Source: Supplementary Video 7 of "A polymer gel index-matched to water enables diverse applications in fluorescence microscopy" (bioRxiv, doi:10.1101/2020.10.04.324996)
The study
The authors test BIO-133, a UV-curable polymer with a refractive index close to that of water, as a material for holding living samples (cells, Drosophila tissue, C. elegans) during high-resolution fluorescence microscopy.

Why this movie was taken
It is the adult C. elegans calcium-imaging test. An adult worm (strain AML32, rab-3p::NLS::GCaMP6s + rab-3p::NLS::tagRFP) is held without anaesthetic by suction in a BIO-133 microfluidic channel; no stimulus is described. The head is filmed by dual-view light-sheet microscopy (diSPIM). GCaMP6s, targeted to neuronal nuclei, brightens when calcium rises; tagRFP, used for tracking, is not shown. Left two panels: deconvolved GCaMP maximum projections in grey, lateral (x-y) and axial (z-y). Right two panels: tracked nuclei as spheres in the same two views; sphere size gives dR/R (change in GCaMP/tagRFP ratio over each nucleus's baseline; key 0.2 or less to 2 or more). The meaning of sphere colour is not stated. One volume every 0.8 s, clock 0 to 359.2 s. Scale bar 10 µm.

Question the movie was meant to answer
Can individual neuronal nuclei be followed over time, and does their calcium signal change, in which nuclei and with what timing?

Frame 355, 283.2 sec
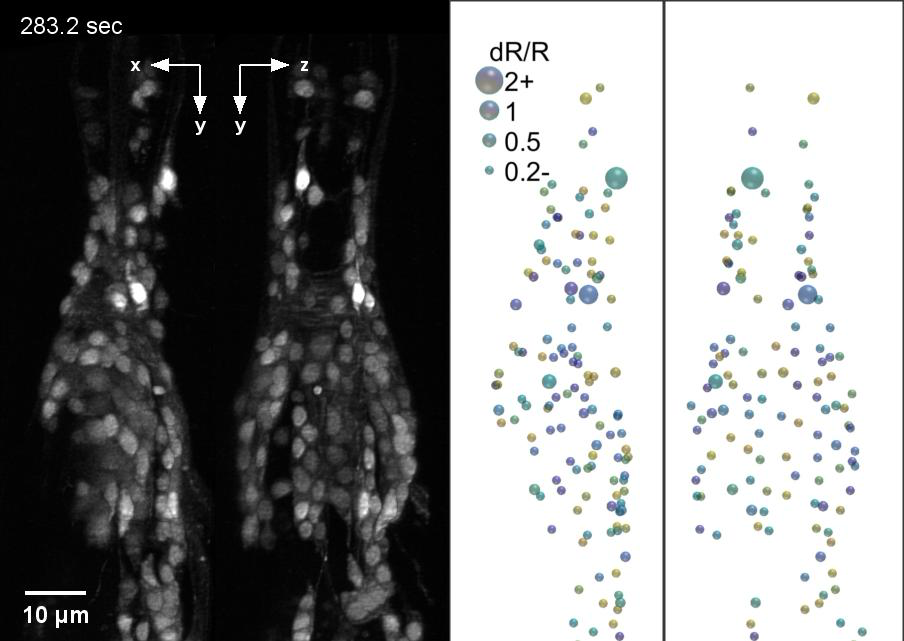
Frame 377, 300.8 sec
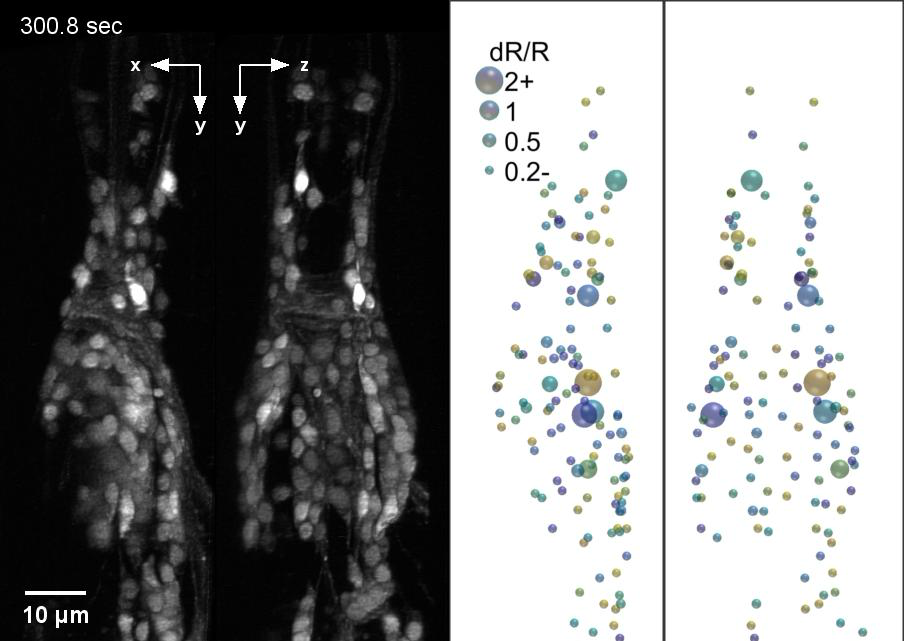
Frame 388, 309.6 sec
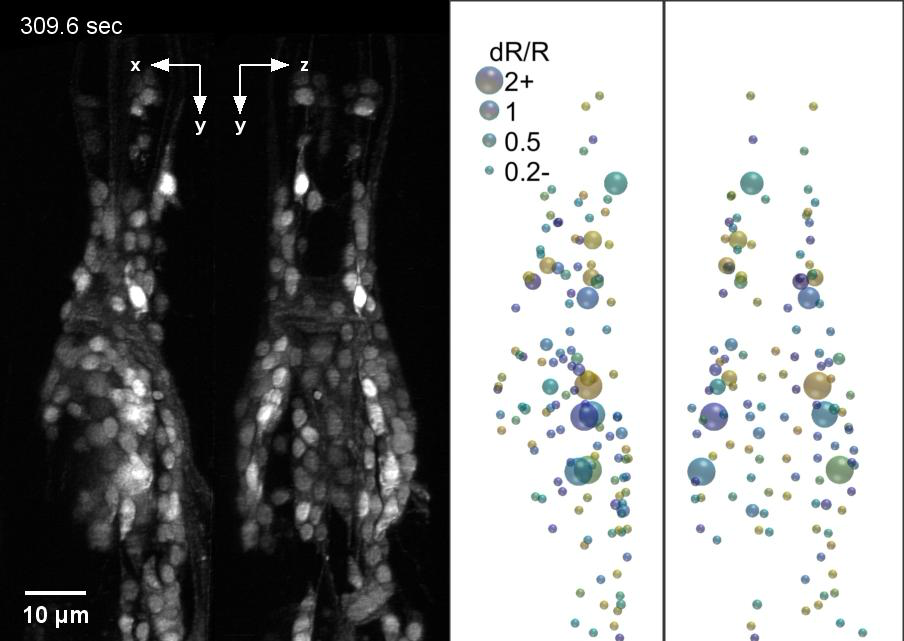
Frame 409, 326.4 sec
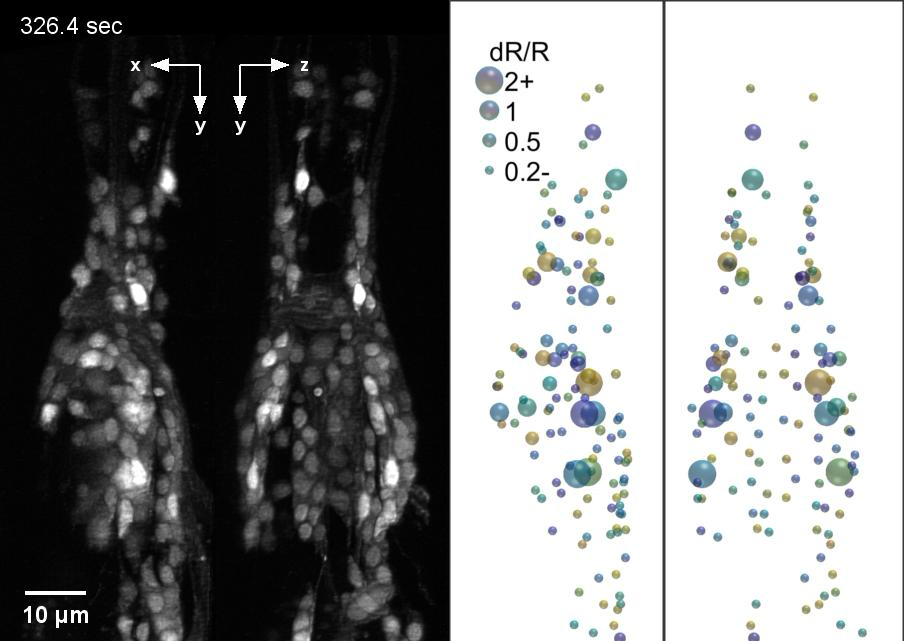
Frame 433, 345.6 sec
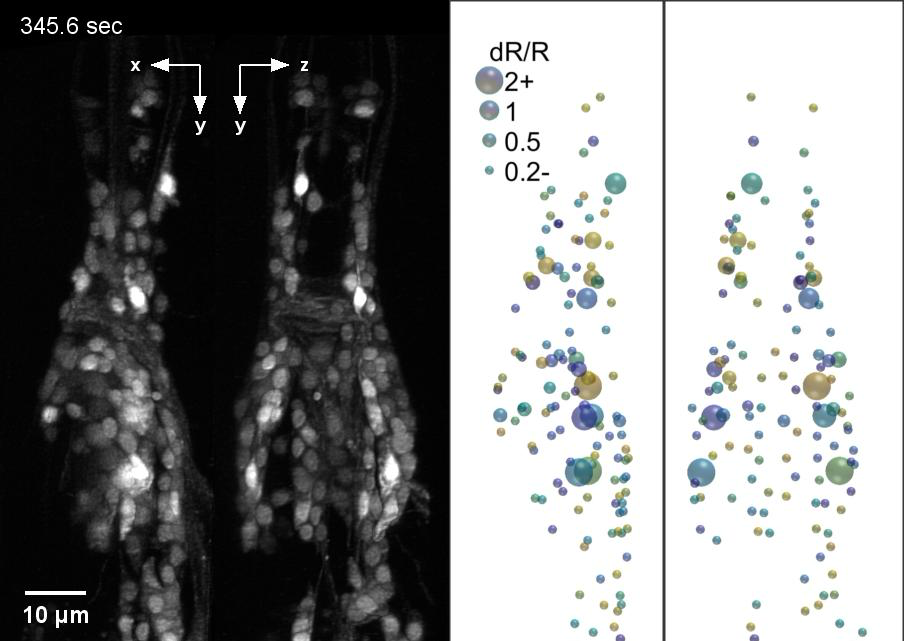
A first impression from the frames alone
Core ignition seems to replace one ventral half-cycle, as if dorsal switch-off were a branch point. Frames: when the dorsal group switched off near 42, 120, 192 and 245 s, the rear ventral pair switched on within seconds. Near 300 s a brief dorsal episode ended, but the core ensemble ignited instead. The ventral pair stayed low until about 348 s, and the dorsal group came back first, at about 318 s. Successive ventral onsets are therefore about 80, 70, 57 and then 99 s apart. Inference: the end of a dorsal phase may be a decision point leading either to the ventral phase or to the core state, with the core resetting or gating a slow dorsal-ventral switch. The notes describe two independent processes, and this exception suggests they interact at onset. Only one such event was seen, so chance is possible.

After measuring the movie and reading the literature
The "skipped" ventral beat was only a weak one
In a held worm, a slow see-saw between two groups of head neurons appeared to miss one beat when a large set of other neurons switched on, but measurement shows the beat came on time, only much weaker in the main pair and shorter.

The cause of what is seen here cannot be tested: there is one worm, one event, no named neurons, and the larval movie is only 62 s long.

The first reader proposed that, near 300 s, a core ensemble of nuclei behind the nerve ring switched on in place of one ventral half-cycle of a slow dorsal-ventral alternation, as though the end of a dorsal phase were a decision point. It named its own refutation: a small ventral rise near 300 s in the raw traces. That rise exists.

I fitted the size of 119 spheres in all 450 frames and checked them against GCaMP brightness at the same nuclei. The alternation is real (r = -0.81, beyond every circular shift), and the core does switch on at 293-305 s. But the rear ventral pair rises from about 300 s, peaks at 307-308 s at dR/R 0.3-0.5, and is down by about 314 s. The rise stands 8 to 20 SD above its flanks in 3 of 3 ventral-phase nuclei, and these are the three largest transients of 119 spheres at that moment.

With this beat restored, 6 of 6 dorsal switch-offs are followed by a ventral switch-on, at 3.2-4.8 s in the pair alone, and the supposed 99 s gap becomes about 57 and 42 s. Dorsal peak intervals shorten steadily from 80 to 41 s, beginning long before the core event, so neither delay nor reset is needed. The core began to rise around the dorsal peak, mostly before the dorsal half-fall, which speaks against 'dorsal off, then choose'.

What counts for the first reader is that the pair's beat was very weak: about a fifth of its usual amplitude, and about a tenth in one of the two nuclei. The third nucleus was not reduced. Core onset may have weakened the pair, or the coincidence may be chance (1 in 6 for the weakest of six beats). Any suppression was brief: with the core still high, the largest dorsal episode and a full-size pair beat followed.

The source paper already reports the rhythm, #79 and #15 in phase with a 45-80 s period and #27 out of phase. Its Fig. 3g shows the small beat just after 5 min as #98 switches on. Kaplan and colleagues describe antagonistic SMDD and SMDV oscillators in immobilised worms, lower SMD activity in reverse command states, and a dorsal-or-ventral branch at reversal end. Matching this worm's nuclei to those neurons is inference. Only the single weak beat is left unexplained.

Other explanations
1. Branch point (core replaces the ventral phase). For: pair amplitude about a fifth of usual. Against: ventral event in 3 of 3 nuclei, at the usual lag; core onset not after dorsal-off. 0.04.
2. Core onset weakens one ventral half-cycle (AIB/RIM-type inhibition). For: the weakest of 6 pair beats is the one at core onset. Against: the third ventral nucleus is not reduced (0.87 against 0.49-0.90); with the core still high, the next dorsal episode is the largest of the movie and the last pair beat is full size (0.86). 0.5.
3. Spontaneous variation in a cycle that is already speeding up. For: intervals shorten from the start; the weakest of six would fall at core onset by chance 1 time in 6. Against: the drop is far outside the spread of the other five. 0.44.
4. The bump is movement, crosstalk or light spread. Against: only 3 of 119 spheres, in ratio (spheres, Fig. 3g) and in grey pixels. The head drifts about 3 px around then without other spheres responding. 0.02.

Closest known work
Nearest: PMC7014571 (Kaplan 2020), passages opened. Same: in immobilised worms SMDD+RMED alternate with SMDV+RMEV+VB01, roughly 10-fold slower than in moving worms; the slow forward/reverse command cycle controls these oscillators; SMDD peak amplitude and SMD mean activity are lower in reverse command states; in behaving worms AIB is needed for forward/reverse modulation of SMD frequency and SMDD amplitude. A branch is known there at the END of reversal: AVA falls couple to either SMDV or SMDD rises, mutually exclusive in 100% of detected falls. Differs: identified neurons; here one weak ventral half-cycle at core ONSET, and a large dorsal peak during the core state. Left as new: only that single weak beat, unexplained.
PMC13661047 (restrained worms), passages opened. Same: anticorrelated SMDD/SMDV, moderately faster than AVA/RME. Differs: bacterial stimuli; no test of phase at AVA onset in the passages read.
PMC8560089 (phase response of the locomotor rhythm), title and abstract opening only: phase-response curves in moving worms by optogenetic muscle inhibition.

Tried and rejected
An earlier three-nucleus composite gave the weak beat about half the usual amplitude (0.39 against 0.75-0.77). The pair alone gives about a fifth (0.17 against 0.70-0.94); the composite was raised by the third nucleus, so the pair-only figure is used. Movement or crosstalk was tested against all 119 spheres and rejected. Two sphere-to-pixel matches (43 and 33) landed on other nuclei with the same time course and were not used for grey traces. A side observation, core nuclei dipping while the dorsal group is high at 320-345 s (r = -0.59 and -0.67 in two nuclei, +0.16 in a third), covers one cycle and is visible in #98 of Fig. 3g.

